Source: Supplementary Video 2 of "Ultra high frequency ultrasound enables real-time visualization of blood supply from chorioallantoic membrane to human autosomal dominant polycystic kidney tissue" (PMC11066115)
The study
The authors graft pieces of human kidney with microcysts, from patients with autosomal dominant polycystic kidney disease, onto the chorioallantoic membrane (CAM, the vessel-rich respiratory membrane) of living chicken embryos, and use ultra high frequency ultrasound to study how the graft is supplied.

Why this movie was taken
It is the first of a daily series (day 1 to day 7). The frames say "Day 1"; the supplementary legend says 12 h after engraftment. Left: B-mode ultrasound (71 MHz, about 30 µm resolution, no contrast agent or Doppler), imaged through saline laid on the CAM; moving speckle reflects moving nucleated chick red cells. Right: inside the green box, "virtual angiography", a running average of absolute frame-to-frame differences, so brightness means change, including any background motion; the video ends with the authors' manual or semi-automatic overlay (red, larger CAM vessels; cyan, microvessels). Clips were recorded for 6 s; playback speed is not stated. Right-hand scale: depth in mm.

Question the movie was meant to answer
Can blood flow be detected in and around the graft at this stage, and where?

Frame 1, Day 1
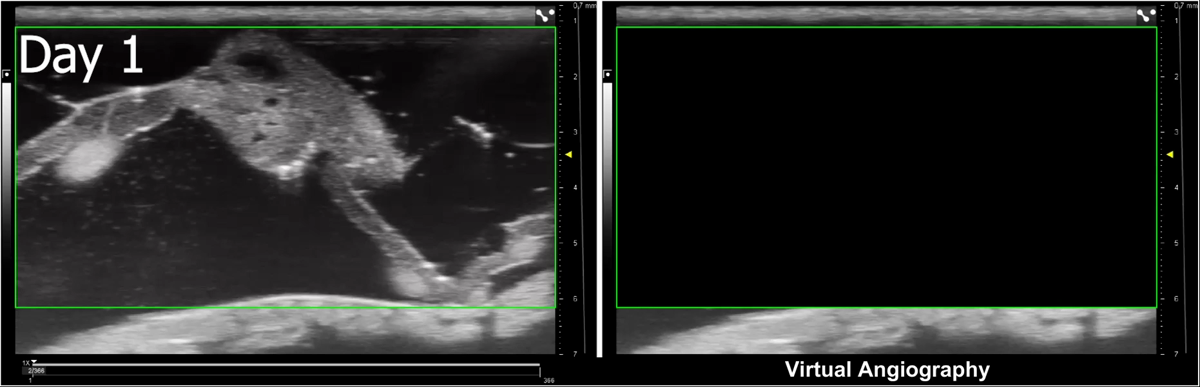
A piece of human polycystic kidney is resting on the chick's respiratory membrane and, about 12 h after grafting, depends on whatever that host can deliver. The graft is the thick, speckled mass draped over the CAM; the small echo-poor holes within it are probably fluid-filled microcysts, perhaps with some tubule or empty vessel lumens. The CAM continues from both sides as a thinner sheet, and the dark space beneath it is probably allantoic fluid. The bright oval swellings along the sheet are probably large CAM vessels cut across, because nucleated chick red cells scatter ultrasound strongly.

Normally the embryonic heart pumps blood through CAM arteries into a dense capillary plexus for gas exchange, and veins return it. Severed from its own circulation, the graft must first live by diffusion, which in tissue generally serves only a few hundred micrometres; this piece is over a millimetre thick, so its core is probably hypoxic. Lasting supply would need chick vessels to grow in or join the human vessels left in the tissue.

The experiment asks whether red cells already move around or inside the graft. This frame shows anatomy only: the angiography map is blank because no frame differences have accumulated, so it does not show absent flow.

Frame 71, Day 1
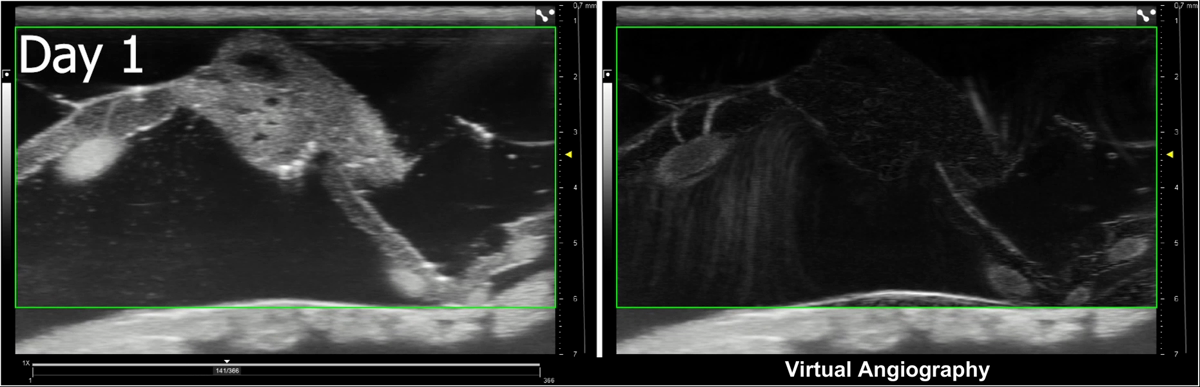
Chick blood is circulating in the CAM around the graft, but no clear perfused vessel shows inside the graft. As frame differences accumulate, the large oval beside the graft changes throughout its interior rather than only at its rim, as moving red cells would make it do; this strengthens its reading as a CAM vessel. Two narrow branches link it to the membrane surface, and similar ovals appear on the other side. A thin trace runs into the graft's margin near its underside, probably a host vessel in the CAM beneath it, and another follows the outer face of the opposite membrane, where the respiratory capillary plexus normally lies.

The graft itself carries only faint, unstructured speckle. It probably still relies on diffusion from this neighbouring host blood, although very slow or narrow flow could be missed.

The tissue beneath the presumed allantoic fluid beats: six even pulses of about 0.07 mm, one every 0.35 s if 366 counter frames span 6 s, probably a transmitted embryonic heartbeat. It then sinks to about 0.1 mm below its starting level. Its bright edge on the map is therefore motion. The streaks below are particles sinking steadily at about 1 mm/s, and those beside the graft are probably debris sinking through saline. None shows perfusion.

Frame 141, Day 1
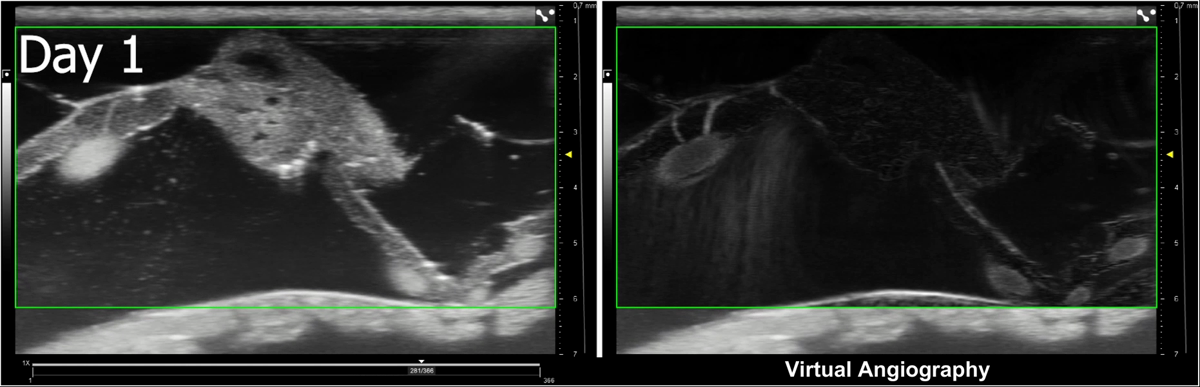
The embryo, or tissue attached to it, makes one abrupt movement beneath the CAM, while the host circulation carries on and the graft still shows no distinct perfused channel. The deep tissue rises by about 0.19 mm in a quarter of a second, drops back almost at once to within about 0.02 mm of its earlier level, and then resumes even pulses of about 0.07 mm every 0.35 s. A heartbeat alone would not make so large a single excursion, so a body or amniotic movement on top of a continuing beat is more likely. As the tissue rises, particles in the fluid are swept away from the graft at up to 1.5 mm/s and many more come into view, so the movement stirs the allantois. They may be urate, since the allantois stores nitrogenous waste.

The graft shifts by only about 0.01 mm, and its faint speckle changes largely in step with the beat, so most of that signal is probably tissue trembling rather than blood. In the large CAM vessels the echoes keep changing at the same rate throughout, as steady circulation would make them do. The streaks beside the graft fade, which supports passing debris, and the microcyst-like holes stay dark.

The host supply therefore reaches the graft's border, and the interior probably still relies on diffusion.

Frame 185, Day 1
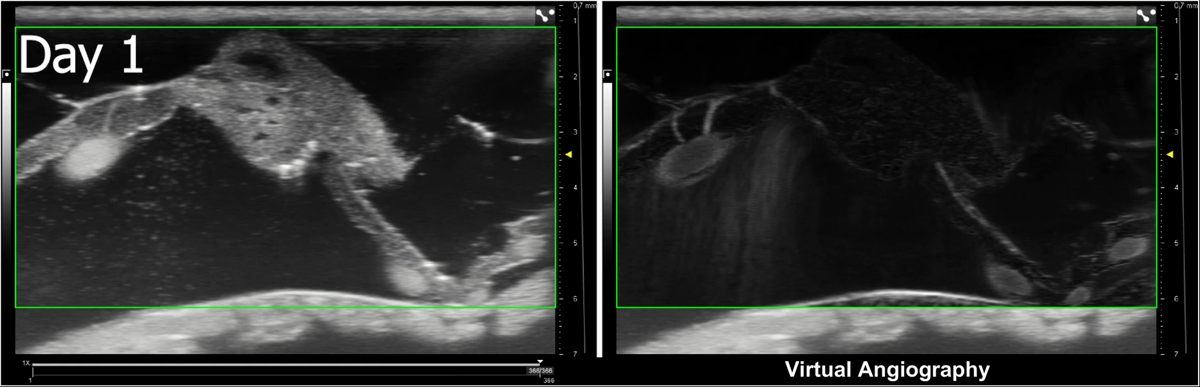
The chick circulation keeps supplying the CAM to the end of the clip, and the graft still shows no distinct perfused channel. The large oval vessel, its two branches and the membrane traces persist, while the graft's microcyst-like holes stay dark and its tissue carries only faint, unstructured speckle. Even averaged over seconds, then, blood delivery is detectable at the graft's border but not inside it. That fits a graft 12 h after transfer that has probably not yet joined the host circulation, although flow below about 30 µm, very slow or outside this plane would escape.

The tissue beneath the allantoic space makes about four more even pulses of 0.07 mm while the graft holds still to within about 0.01 mm. The interval of 0.35 s is about 175 per minute if 366 counter frames span 6 s. Chick embryos in closed eggs average 206–231 beats per minute in the second half of incubation (PMC6891743), so a heartbeat is the likely driver, perhaps slowed because an opened egg cools, or mistimed because the true playback speed is not given. Particles in the fluid keep sinking at about 1 mm/s, independently of the vessels.

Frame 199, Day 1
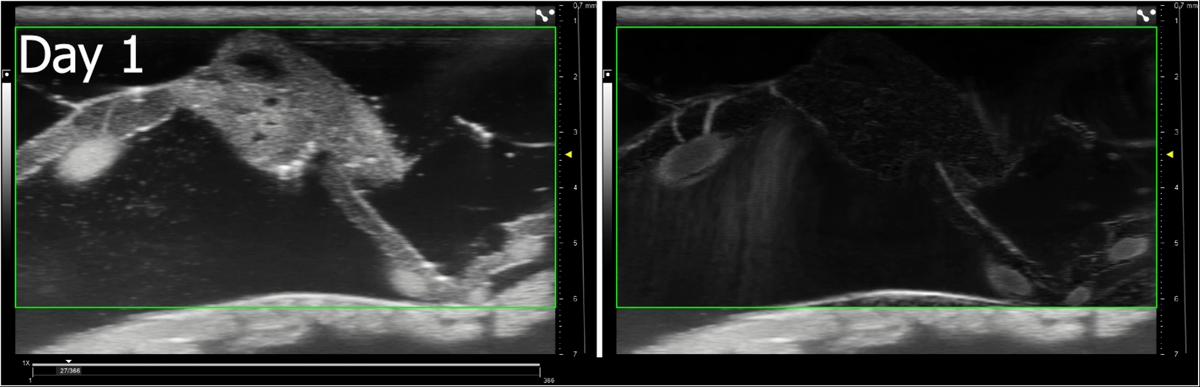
The host's supply cannot have changed: the clip has restarted, so this is the same day-1 circulation, now with the authors' labels flashed on and off. The motion map has also stopped updating; it stands at its final average, so traces that stay on it are no longer new evidence of flow. The labels outline four large CAM vessels, the big oval beside the graft and three smaller profiles on the opposite side, and none inside the graft. This supports my reading of the ovals, though it is not independent evidence, since the labels rest on the same images.

The big vessel lies toward the allantoic side and sends its two branches up to the outer surface, matching known CAM anatomy, in which large vessels in the mesenchyme connect with capillaries in the chorionic layer (PMC4821564). Nothing here tells artery from vein.

The outlined conduits sit roughly a millimetre or more from the graft's main mass, too far to feed it by diffusion. Its oxygen therefore probably comes from finer host vessels touching it, such as the still unlabelled trace at its margin.

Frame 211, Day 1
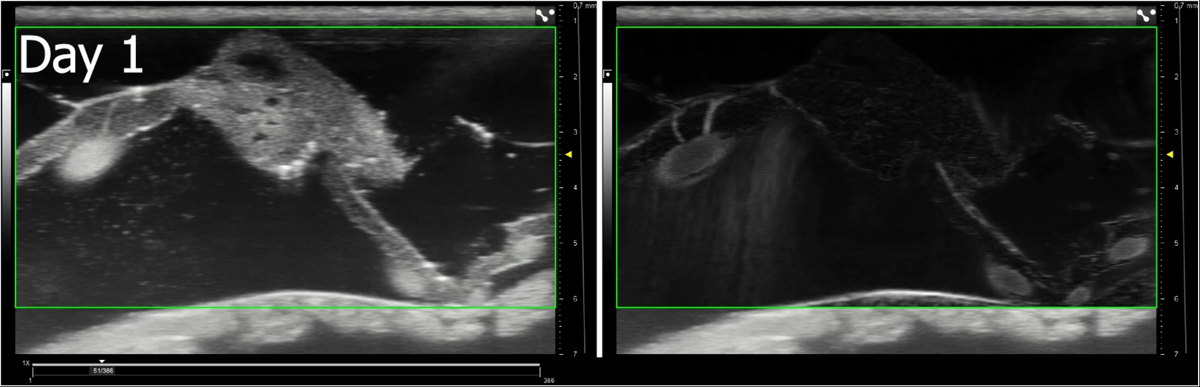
The embryo's beat replays beneath the CAM while the graft holds still. The clip's counter advances 24 of 366 frames, which is about 0.4 s if the whole count spans the 6 s recording. The large vessel's branches and the membrane traces look steady, but the map beside them is a finished, still picture, so this says nothing further about flow. In the ultrasound image itself the echoes inside the large CAM vessel still change from frame to frame, as moving red cells make them do, and the graft's microcyst-like holes stay dark.

The tissue beneath the allantoic space rises to a peak, sinks by about 0.07 mm and climbs to a second peak a third of a second later. This is the same even pulse as before, seen more closely, and it is therefore probably a transmitted heartbeat.

The fluid's particles do not follow the pulse: they move steadily away from the membrane at roughly 1 mm/s. Settling, stirring or a push from the ultrasound beam could carry them; blood flow does not.

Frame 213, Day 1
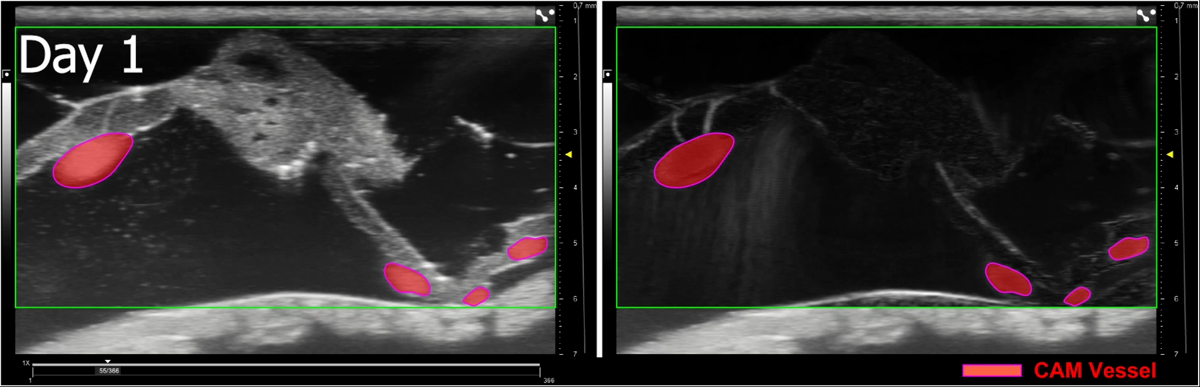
The beat-driven tissue beneath the allantoic space falls slightly, and nothing new can be read about the circulation: the clip's counter advances only four frames, about 0.07 s if the full count spans the 6 s recording, and the motion map is no longer updating. The authors' labels return, now named as CAM vessels, and mark the same four host conduits and nothing in the graft.

The largest outline is roughly 1.6 mm long but only about 0.8 mm across. A vessel cut obliquely would look like this, so the shorter measure is probably closer to its true calibre. A vessel this wide most likely distributes or collects blood, leaving exchange to the finer branches and capillaries, which are still unlabelled.

The finished map also faintly outlines the graft's underside, but the two signals differ. Along the underside the echoes change slowly and largely with the beat, as a trembling edge would. Along the thin trace at the graft's margin they change about twice as strongly and are scrambled from one frame to the next, as in the large conduits. My reading of the trace as a host vessel is therefore firmer, though it is still less certain than for the conduits, whose whole interiors change.

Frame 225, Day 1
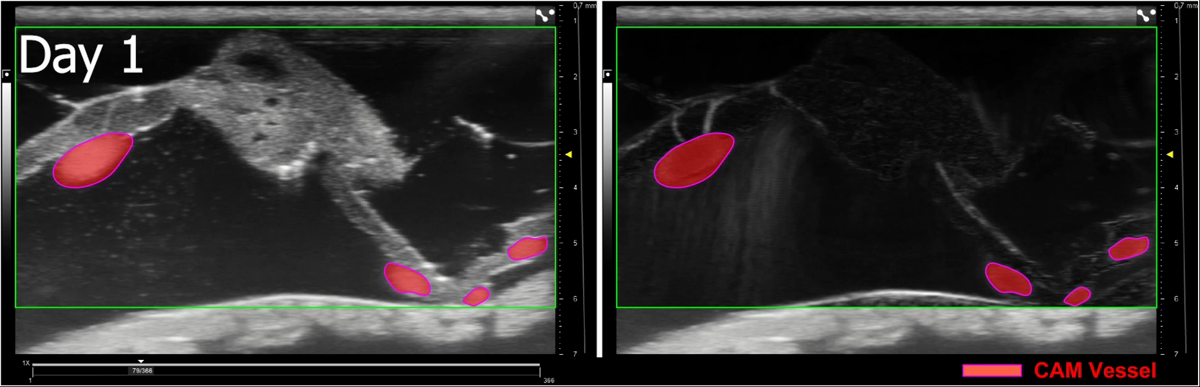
The embryo-side tissue beats again, and the graft, with its microcyst-like holes still dark, does not visibly follow. The counter advances another 24 frames, again about 0.4 s if the full count spans 6 s. The vessel traces belong to a map that has stopped updating, so they neither strengthen nor weaken the case for flow here.

The tissue beneath the allantoic space dips slightly, rises by roughly 0.07 mm, then sinks again, one even cycle of about a third of a second after the last. Such regularity fits a transmitted embryonic heartbeat. The graft trembles by only about 0.01 mm with it, enough to give its tissue faint speckle on the map but too little to mimic a vessel within it.

Particles in the allantoic fluid drift one way, away from the membrane; one faint cluster sinks by roughly half a millimetre, without reversing with the beat. At about 1 mm/s, this is fast for fine particles settling by weight alone, so fluid stirring or a push from the ultrasound beam may contribute.

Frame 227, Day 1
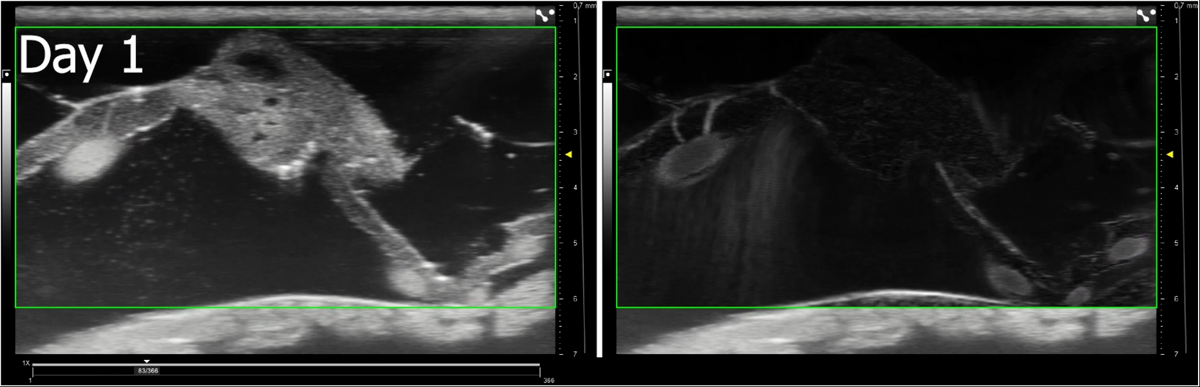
The deep tissue is finishing its downstroke, and nothing else changes. The counter advances only four frames, about 0.07 s if the full count spans 6 s, and the motion map is standing still. The graft's microcyst-like holes stay dark.

With the labels removed, the finished map shows an uneven change signal in the large CAM vessel: moderate across the lumen, stronger around the edge, and interrupted along its deep side by a thin dark crescent. Over the recording, echoes in the centre change at random from frame to frame, as passing red cells make them, whereas those along the deep edge also change partly in step with the embryo's beat. Slight wall pulsation therefore contributes to the edge. Red cells sheared past one another near the wall, or compressed strong echoes in the centre, could add to the contrast, so it is not a velocity profile.

The strongly scattering blood is also only about a millimetre long, shorter than the roughly 1.6 mm outline. The outlined tip nearest the graft is less echogenic yet changes fast, so it may be a part of the vessel only grazed by this plane. My earlier size estimate therefore describes the authors' outline, not necessarily the lumen.

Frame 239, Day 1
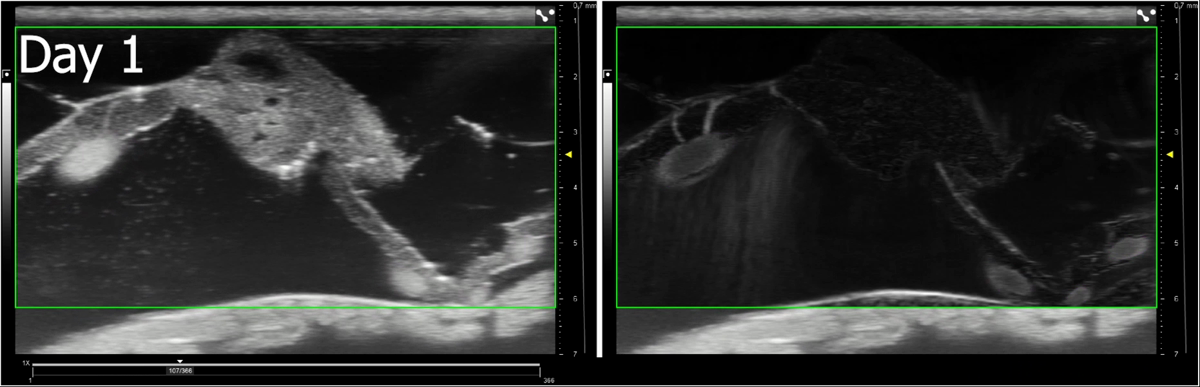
The embryo-side tissue gives another pulse in the same even series, while the graft's holes stay dark and the still map adds nothing about flow. Over another 24 counter frames (about 0.4 s if the full count spans 6 s), the tissue beneath the allantoic space rises by roughly 0.07 mm and sinks again. Its peak follows the last by about a third of a second, so the interval is constant, which further supports a transmitted heartbeat.

The fluid's particles do not move as one body. A group beside the graft sinks by about 0.2 mm in half this interval, somewhat over 1 mm/s, and continues downward as the deep tissue falls back, while those farther to the side sink at roughly half that speed. The flecks just under the graft scarcely shift. Uniform settling would not explain this; local stirring, or a beam push that is weaker behind the attenuating graft, fits better. The flecks could instead be echo artefacts from the graft's bright edge. Either way, the fluid drift is independent of blood delivery.

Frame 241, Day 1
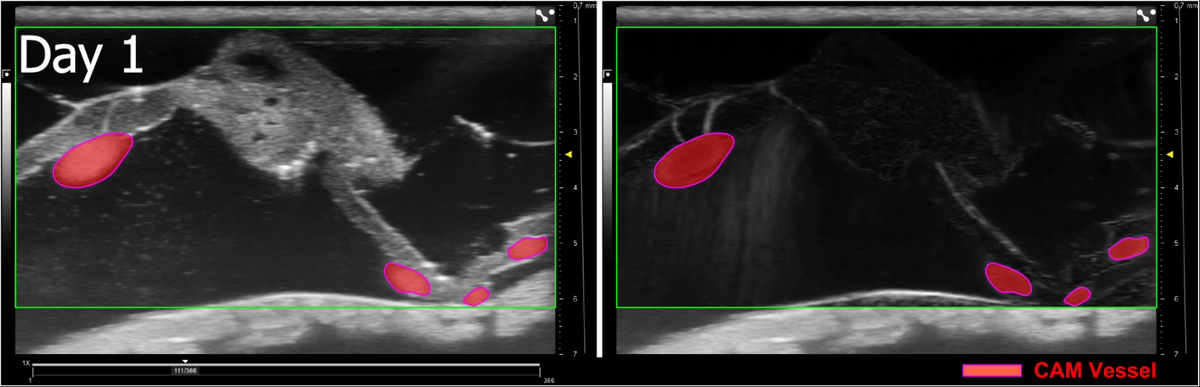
The next beat is just beginning in the deep tissue, and the circulation gives no new sign either way: the counter advances only four frames, about 0.07 s if the full count spans 6 s, beside a motion map that is no longer updating. The returning labels mark the same four large CAM vessels. They cover only this class, so the unlabelled branches and membrane traces have not been ruled out as smaller host vessels.

The large vessel's dark crescent remains faintly visible beneath the label. Since the map is still, its staying in place does not show that it is stable, only that it is part of the average. The authors' outline includes both the crescent and the thin strip of change beyond it. That strip pulses partly with the beat, so the deep wall probably moves slightly with each heartbeat; blood near the wall could add to it. The uncertainty affects the vessel's apparent calibre, not the conclusion that blood moves through it.

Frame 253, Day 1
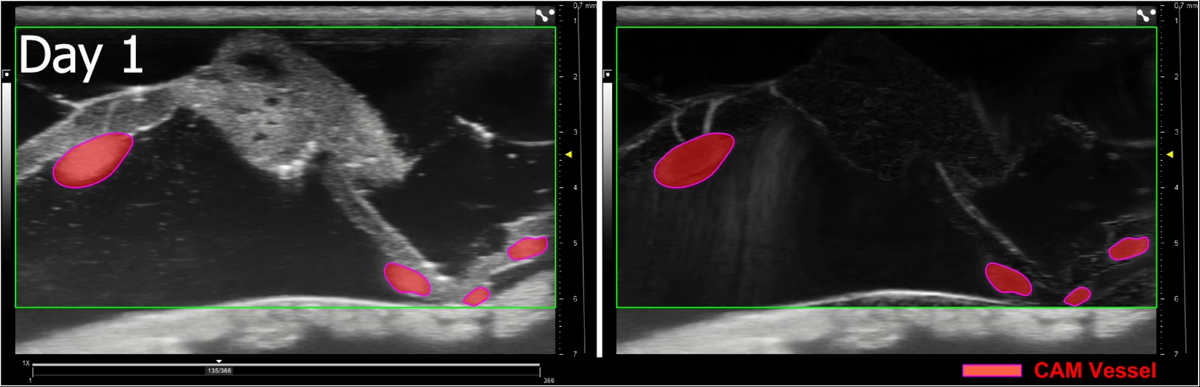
The embryo's even beat is interrupted as a slower movement begins beneath the CAM. Over another 24 counter frames (about 0.4 s if the full count spans 6 s), the tissue beneath the allantoic space completes one ordinary pulse, falling by about 0.06 mm from its peak. When the next rise falls due, it does not come: the tissue pauses, then slips a further 0.03 mm or so below its usual resting level. A heart that had merely missed a beat would leave the tissue at rest, so a body or amniotic movement drawing it down is probably superimposed on the beat. The graft does not share the movement, and its microcyst-like holes stay dark.

The motion map is still, so the branches and membrane traces on it say nothing about flow during this change.

Particles just below the large vessel sink by about 0.2 mm, near 0.5 mm/s, slower than the groups followed earlier. This again suggests uneven drift in the fluid. A thin horizontal echo among them stays at constant depth, so it is probably an artefact rather than a particle.

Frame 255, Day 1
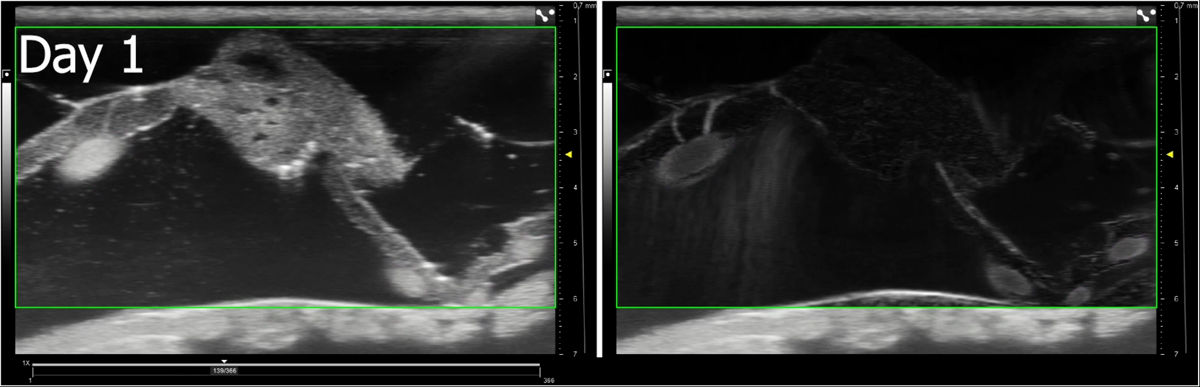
The embryo-side tissue is now falling away: it drops by about 0.04 mm in four counter frames (about 0.07 s if the full count spans 6 s), already well below the lowest point of its earlier pulses. The graft stays where it is and its microcyst-like holes stay dark.

With the labels gone, the finished map shows the three smaller host vessels on the opposite side changing across most of their interiors, as moving red cells would produce. The smallest blends with the echogenic tissue around it in the anatomical image, so its motion identifies it better than its brightness does. None of the three shows an obvious dark crescent like the large vessel's. The crescent is therefore probably a local feature of that vessel's deep side, such as its wall or slow blood beside it, rather than a pattern common to every CAM vessel, although the smaller profiles may be too small to resolve one.

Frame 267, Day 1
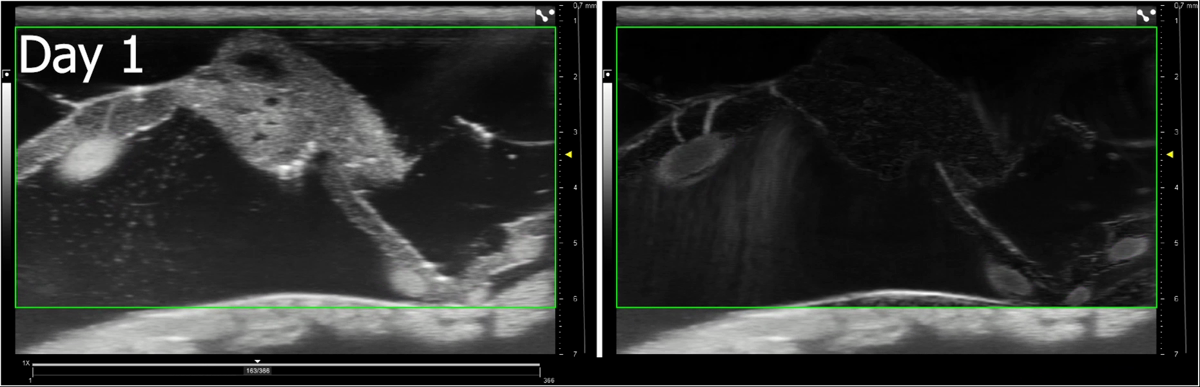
The embryo, or tissue attached to it, probably moves beneath the allantoic space and stirs the fluid, while the graft holds still. Over another 24 counter frames (about 0.4 s if the full count spans 6 s), the deep tissue dips a little further, to about 0.1 mm below its starting level, rises by roughly 0.2 mm in about a quarter of a second, peaks briefly, then falls back by about 0.07 mm. This excursion is nearly three times the usual 0.07 mm pulse, so a heartbeat alone probably does not explain it; embryonic or amniotic movement may add to it. Its peak comes about two beat intervals after the last normal one, so the heart probably kept its rhythm underneath.

As the tissue rises, particles in the fluid are swept sideways away from the graft at up to about 1.5 mm/s, many more become visible below the large vessel, and a small cluster appears under the graft. Displaced fluid therefore probably carries some of them into the imaging plane.

The graft shifts by only about 0.01 mm and its microcyst-like holes stay dark. The motion map is still, so it cannot report flow during this movement.

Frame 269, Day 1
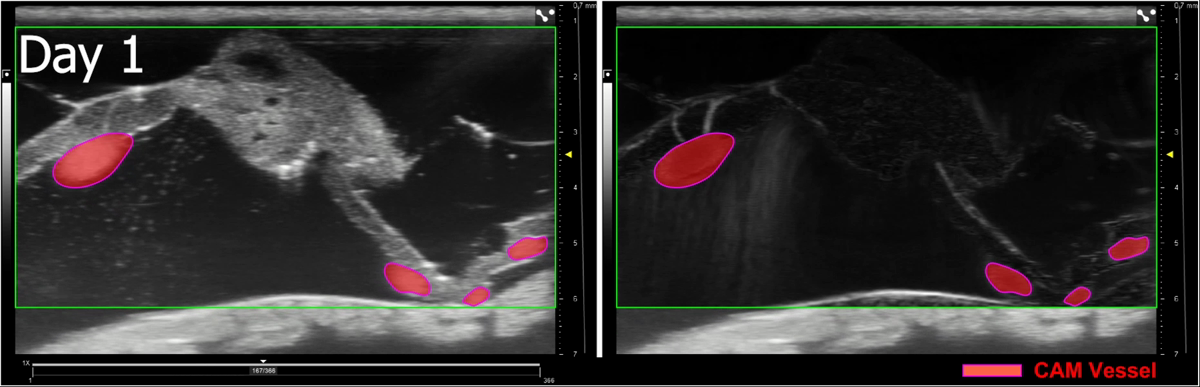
The embryo-side tissue has already returned to its usual resting level, so its large movement was a brief dip and rebound rather than a lasting change of position. It settles by about 0.02 mm more as the counter advances four frames, about 0.07 s if the full count spans 6 s. The returning labels mark the same four CAM vessels. The two branches of the largest vessel, the trace at the graft's margin and the one along the opposite membrane remain without labels on a map that is no longer updating.

The particles that appeared below the large vessel outlast the movement, as they would if displaced fluid had carried them into the plane rather than noise making them flicker.

The graft moved no more during this jolt than it does with each heartbeat, about 0.01 mm, so the embryo's motion couples weakly to it, and its microcyst-like holes stay dark. Such motion is unlikely to have hidden a strongly perfused vessel there, although slow or very narrow flow could still be missed.

